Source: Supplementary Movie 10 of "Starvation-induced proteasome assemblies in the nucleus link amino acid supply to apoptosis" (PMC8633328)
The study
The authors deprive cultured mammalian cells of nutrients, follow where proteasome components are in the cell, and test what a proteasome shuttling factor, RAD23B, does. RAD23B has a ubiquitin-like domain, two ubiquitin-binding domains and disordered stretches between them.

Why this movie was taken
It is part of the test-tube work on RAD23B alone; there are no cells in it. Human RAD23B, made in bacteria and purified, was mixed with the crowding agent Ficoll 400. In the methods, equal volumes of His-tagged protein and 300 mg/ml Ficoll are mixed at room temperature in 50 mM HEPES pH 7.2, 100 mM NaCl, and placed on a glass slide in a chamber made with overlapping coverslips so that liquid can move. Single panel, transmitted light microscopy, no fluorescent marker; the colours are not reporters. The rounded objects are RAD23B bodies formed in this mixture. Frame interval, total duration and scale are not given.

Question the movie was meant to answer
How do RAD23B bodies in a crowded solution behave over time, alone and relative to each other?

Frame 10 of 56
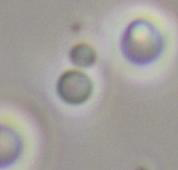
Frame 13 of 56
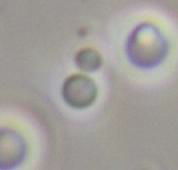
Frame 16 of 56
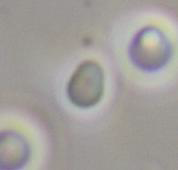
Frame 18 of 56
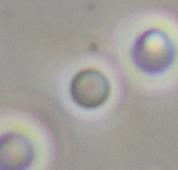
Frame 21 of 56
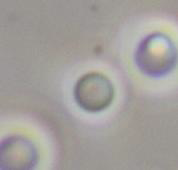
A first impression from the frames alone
Two RAD23B bodies become one smooth drop within one interval and a circle within two more. Seen: two separate outlines in frame 15, one neckless egg-shaped body in frame 16, and a circle by frame 18. By eye, most of the shortening is over before the first fused frame, so no neck is ever caught. Established: surface tension drives liquid drops to coalesce and round up. Inference: RAD23B alone, with Ficoll and without ubiquitin or proteasomes, forms liquid drops with no lasting elastic network. This is the movie's central event, but there is only one. With no time or length scale it gives no viscosity.

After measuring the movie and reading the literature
Two RAD23B droplets merge and quickly turn round
One pair of nearly touching droplets of the purified protein RAD23B merges between two consecutive movie frames and is round within about two more, as liquid drops do; the paper already prints this same event in its Figure 8j.

What is missing comes first. There is one fusion of one pair, with no time scale, FRAP or size series, so viscosity and elasticity were not measured.

The event is real. For fifteen frames a large and a small RAD23B drop drift together almost touching, with near-constant radii (17.4 and 12.6 px) and an apparent gap of about 2-3 px. In frame 16 there is one egg-shaped body. Its length falls from 61.9 px end to end to 47.3, 41.7 and 40.5 px: 68, 94 and 99% of the shortening. Any concavity in frame 16 (0.6 px) is no deeper than on later round frames. From frame 18 aspect ratio is 1.026 +/- 0.015, near what the tool gives for a synthetic circle (1.013) and equal to a true 1.03; frames 24 and 46 are isolated high readings.

Trivial causes fail. A distant drop makes an ordinary step from frame 15 to 16, so no frames are missing there, although about every fifth interval in the file is half length. The fused centre lies about 1.3 px from the pair's drift-corrected centre (my arithmetic). A speck beyond the small drop is drawn about 5 px toward the closing body, as expected if the far end retracts (inference). One measurement fits less well: the fused volume is 5.2% above the sum, more than the scatter, and a plausible common edge bias does not remove it. Conservation holds only to about 5%.

Coalescence by surface tension is the best account for this pair. 'No lasting elastic network' is an inference limited to this pair and to times beyond a few frames: other condensates that fuse are measurably viscoelastic, and whether other touching RAD23B bodies all fuse is unknown, since Fig. 8i stills show close or touching bodies without their later fate. The absence of ubiquitin and proteasomes comes from the methods. Nothing here reaches proteasome foci in cells, a limit a referee raised; the in-cell movie shows one merger of foci, with summed signal 7,843 before and 8,181 after.

The paper already shows it. Fig. 8j 'Fusion 2' matches this event by eye, and 'Fusion 1' shows a shoulder or neck, so 'no neck is ever caught' applies only to the movie. Its 1 um bar supplies a length scale, about 1.1-1.8 um drops by eye. A referee asked for a time scale; only bars are mentioned in reply. Supplementary Fig. 8 was not available to me. What I add is bookkeeping: the result is ordinary and printed.

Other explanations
(a) Missing or spliced frames between 15 and 16: rejected by normal step of a distant drop; under 2%.
(b) One drop slides over or under the other in z without merging: against it, the egg-shaped intermediate, no second outline later and the volume rise to within 5% of the sum; about 1%.
(c) Small drop leaves focus while the large one swells: does not predict the egg or the centre shift; about 1%.
(d) Gel-like bodies that stick and partly round: this pair reaches the AR floor; 1-2% for this pair. For RAD23B bodies in general it is untested: stills in Fig. 8i show close or touching bodies, including a small cluster, and a still cannot say whether they later fuse.
(e) Viscoelastic rather than simple liquid: cannot be separated here. PMC8514506 reports fusion times up to about two-fold or more off the viscous prediction.
(f) The wait of at least 15 frames at near contact: film drainage, height offset or stabilised surface; undetermined, since the apparent gap (about 0.1 um) is below optical resolution.

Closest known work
Nearest: PMC8633328 (opened), the source, which prints and interprets this same event. Left as new: only frame-by-frame shape, volume and continuity measurements.
PMC8514506 (opened, passages): timed fusion of four other condensates with 50 g/l Ficoll70; same physics, different molecules, with viscosity and tension measured.
PMC13083955 (opened, passages): phase separation of yeast Dsk2, a related shuttle factor; different protein, no fusion passage found with my words.
PMC8467775 (opened, passages): proteasome foci in hyperosmotic stress; only cites Yasuda et al. 2020, which per the authors' rebuttal also saw RAD23B phase separate in vitro. Yasuda et al. was not found in my searches and not read.

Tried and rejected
Frame-drop test with distant drops (nothing missing at 15-16). Blend test of frame 16 (not a simple blend). Fixed-threshold segmentation (halo merged objects; replaced by radial edges). Common edge bias as the cause of the 5% volume rise (needs an implausible 1.25-1.5 px), so the rise stays unexplained; halo or focus effects on the small drop are a guess. Speck jitter as a Brownian clock: variance rises from 0.4 to 1.4-1.8 px2 per axis over lags 1-4, but speck size, wall distance and viscosity are unknown, so no time scale is given. Search for lasting doublets in Fig. 8 stills (undecidable from stills). Raw frame rate was not available.

